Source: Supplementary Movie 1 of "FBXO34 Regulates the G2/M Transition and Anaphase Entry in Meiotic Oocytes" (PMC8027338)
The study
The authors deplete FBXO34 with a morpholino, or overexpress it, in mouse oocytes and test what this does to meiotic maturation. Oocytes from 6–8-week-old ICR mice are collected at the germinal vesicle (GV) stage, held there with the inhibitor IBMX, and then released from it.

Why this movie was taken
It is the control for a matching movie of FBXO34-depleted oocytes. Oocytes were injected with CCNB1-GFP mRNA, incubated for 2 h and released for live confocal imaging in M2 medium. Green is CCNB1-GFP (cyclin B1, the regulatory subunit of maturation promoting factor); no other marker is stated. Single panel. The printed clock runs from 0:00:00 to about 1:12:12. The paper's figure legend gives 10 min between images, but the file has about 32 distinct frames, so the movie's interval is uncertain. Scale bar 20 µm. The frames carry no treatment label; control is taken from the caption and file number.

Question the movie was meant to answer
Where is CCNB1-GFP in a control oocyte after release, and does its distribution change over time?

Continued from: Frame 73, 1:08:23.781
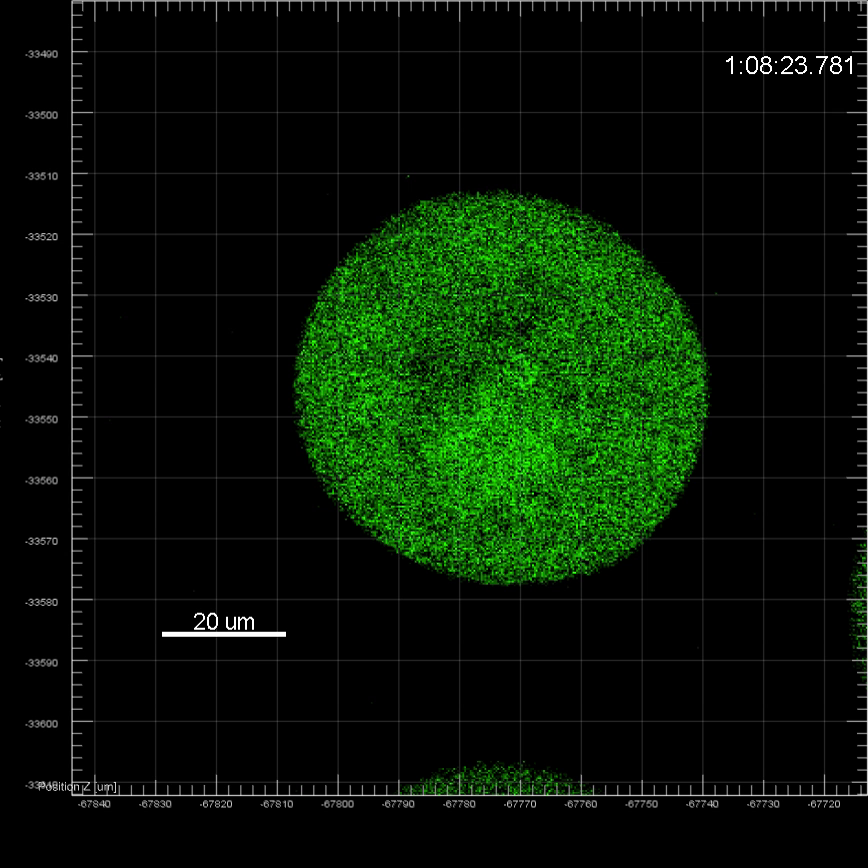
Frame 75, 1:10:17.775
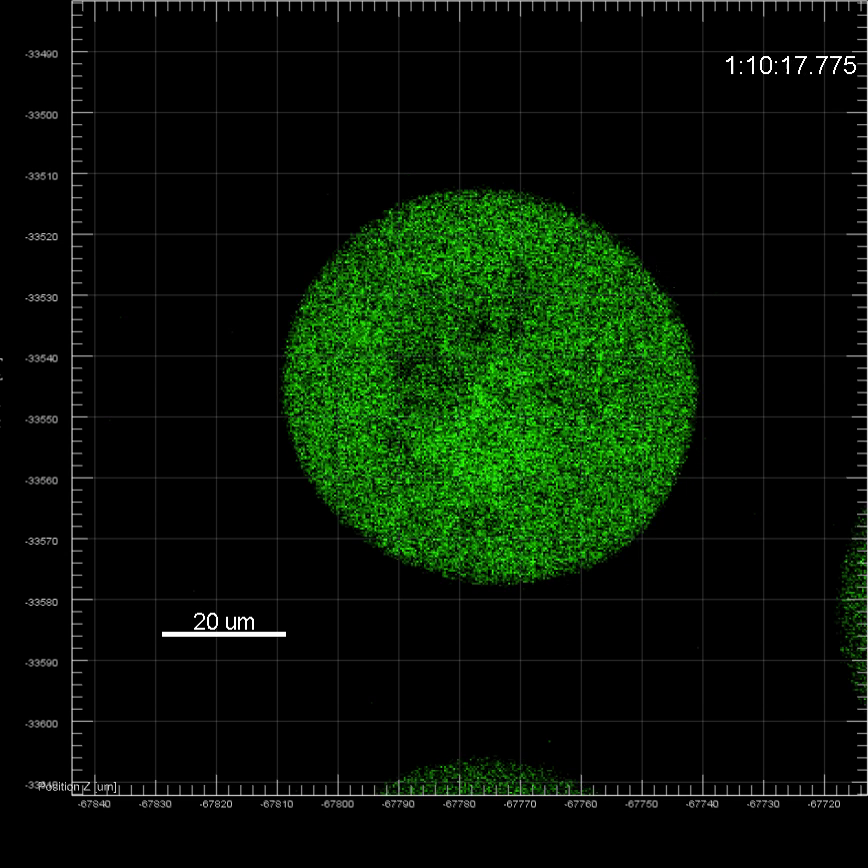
The oocyte continues to even out its cyclin B1: in what looks like a fresh scan by 1:10:17, the excess in the former GV is fainter and patchier, about a quarter to a third above the cytoplasm, and extends toward the cell centre without a border. Mixing is therefore advanced but not complete. Reporter remains abundant in the cytoplasm, so dispersal after GV breakdown still explains the nuclear decline better than wholesale destruction.

The small spot on the cell-centre side no longer stands apart from this band, which weakens a stable binding site, though focus could hide one. The nearby dim patches are distinct, with small dark pockets, and are probably organelle clusters that exclude the reporter. In other work, mitochondria and ER gather around the chromosomes and forming spindle after GV breakdown (PMC11095938); that would fit a slowly filling nuclear space, but neither is marked here. A neighbouring oocyte shifts the same way, so the 2 µm displacement is probably field drift.

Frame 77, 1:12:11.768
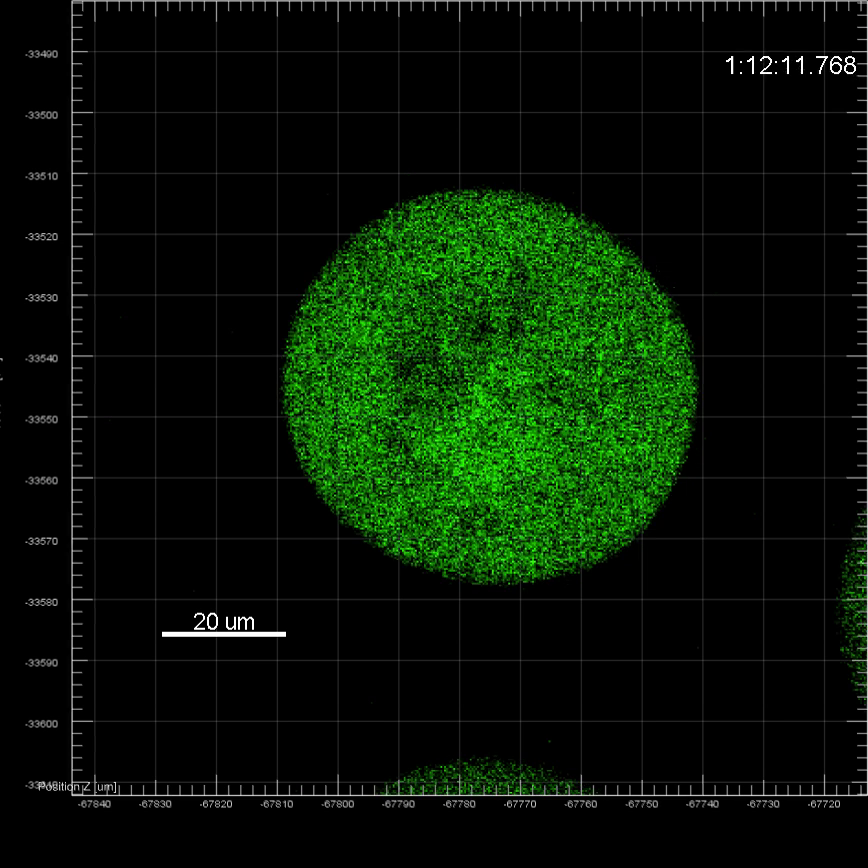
The oocyte shows no further redistribution of CCNB1-GFP: the faint, borderless excess in the former GV and the dark perinuclear pockets stay in place. Because the grain also repeats, this is probably still the scan from 1:10:17, so the last two minutes cannot show whether mixing is complete.

The movie therefore ends with cyclin B1 abundant throughout a largely mixed cell, after about eight independent scans. This oocyte kept cyclin B1 out of its nucleus, concentrated it there by 0:20:53, then lost the nuclear boundary by 0:40:50. The order fits MPF activation driving nuclear entry and envelope breakdown, but neither CDK1 activity nor the envelope was measured, and weak binding versus slow organelle filling remains unresolved for the late excess.

As a baseline, this can separate two possible defects in FBXO34-depleted oocytes: failed nuclear entry would point to the CDK1 switch or cyclin B1 transport, whereas entry without dispersal would point to later breakdown.

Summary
This mouse oocyte goes through the switch from prophase arrest into meiosis I, seen through the location of cyclin B1. At 0:00:00 CCNB1-GFP fills the cytoplasm but not the GV, probably because export outpaces import. Exclusion is displayed through 0:19:57, although that scan first appeared at 0:10:26; it carries a trace of signal just inside the GV margin. By 0:20:53 the GV is saturated with reporter and the cytoplasm has dimmed by about a fifth, so cyclin B1 has moved across a still effective envelope. At 0:30:23 the nuclear pool remains, slightly less saturated, in a GV section about 17% smaller. By 0:40:50 the boundary is ragged, the nuclear signal has dropped to about 1.7 times the cytoplasm and the cytoplasm is about 3% brighter, which fits GV breakdown and mixing. A weakening excess remains in the former GV to 1:12:11.

In other work, falling cAMP lets CDK1–cyclin B1 activate, enter the nucleus and dismantle the envelope. The order here fits, but CDK1 activity and the envelope were not measured. Frames repeat eight scans, roughly 10 minutes apart, so entry preceded barrier loss by about 10–30 minutes. The cytoplasm never regains its starting brightness, ending about 18% below it, so some loss of reporter or a change of focus cannot be excluded.

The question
CCNB1-GFP is first cytoplasmic, then concentrated in the GV, then dispersed through the cell, so its distribution clearly changes. The frames at 0:00:00, 0:20:53, 0:40:50 and 1:12:11 show this sequence. The movie answers the question clearly for this one oocyte, but only partly for control oocytes in general and for timing: each transition is known only to about 10 minutes, the time between IBMX release and clock zero is not given, and the peak is saturated. GV breakdown is inferred from loss of the reporter boundary. The frames cannot show that FBXO34 controls any step. In the matching movie, one FBXO34-depleted oocyte also loads its GV between the scans near 10 and 20 minutes and loses the smooth boundary by about 30 minutes, one scan earlier than here. This pair alone therefore does not show failed nuclear entry or dispersal; many oocytes, timed from release, are needed.

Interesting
1. The former GV keeps a declining CCNB1-GFP excess for about 30 minutes after its boundary fails, about 1.7, 1.5, 1.4 and 1.3 times the cytoplasm in successive scans, far slower than free diffusion predicts. Cyclin B1 may bind weakly near chromosomes, or organelles may fill the space slowly. The excess is convincing (high confidence), its cause uncertain. FRAP, inert GFP and DNA or mitochondrial markers could separate these.

2. The GV section appears about 25 µm wide when loaded, against 21–22 µm before, and about 17% smaller in area by 0:30:23. Nuclear area falls by about 12% before GV breakdown in other mouse oocytes (PMC4016838), so the nucleus may swell and then contract or fold before rupture, but saturation and focus make this low confidence. Unsaturated z-stacks with a lamin marker every minute would test it.

3. No dark nucleolus interrupts the loaded GV, although mouse GVs usually contain a large one; the loaded GV of the matching oocyte does have a paler area. Here it may already be disassembling, lie outside the section, be hidden by saturation or admit the reporter. Confidence is low; nucleolar and DNA markers in z-stacks would tell.

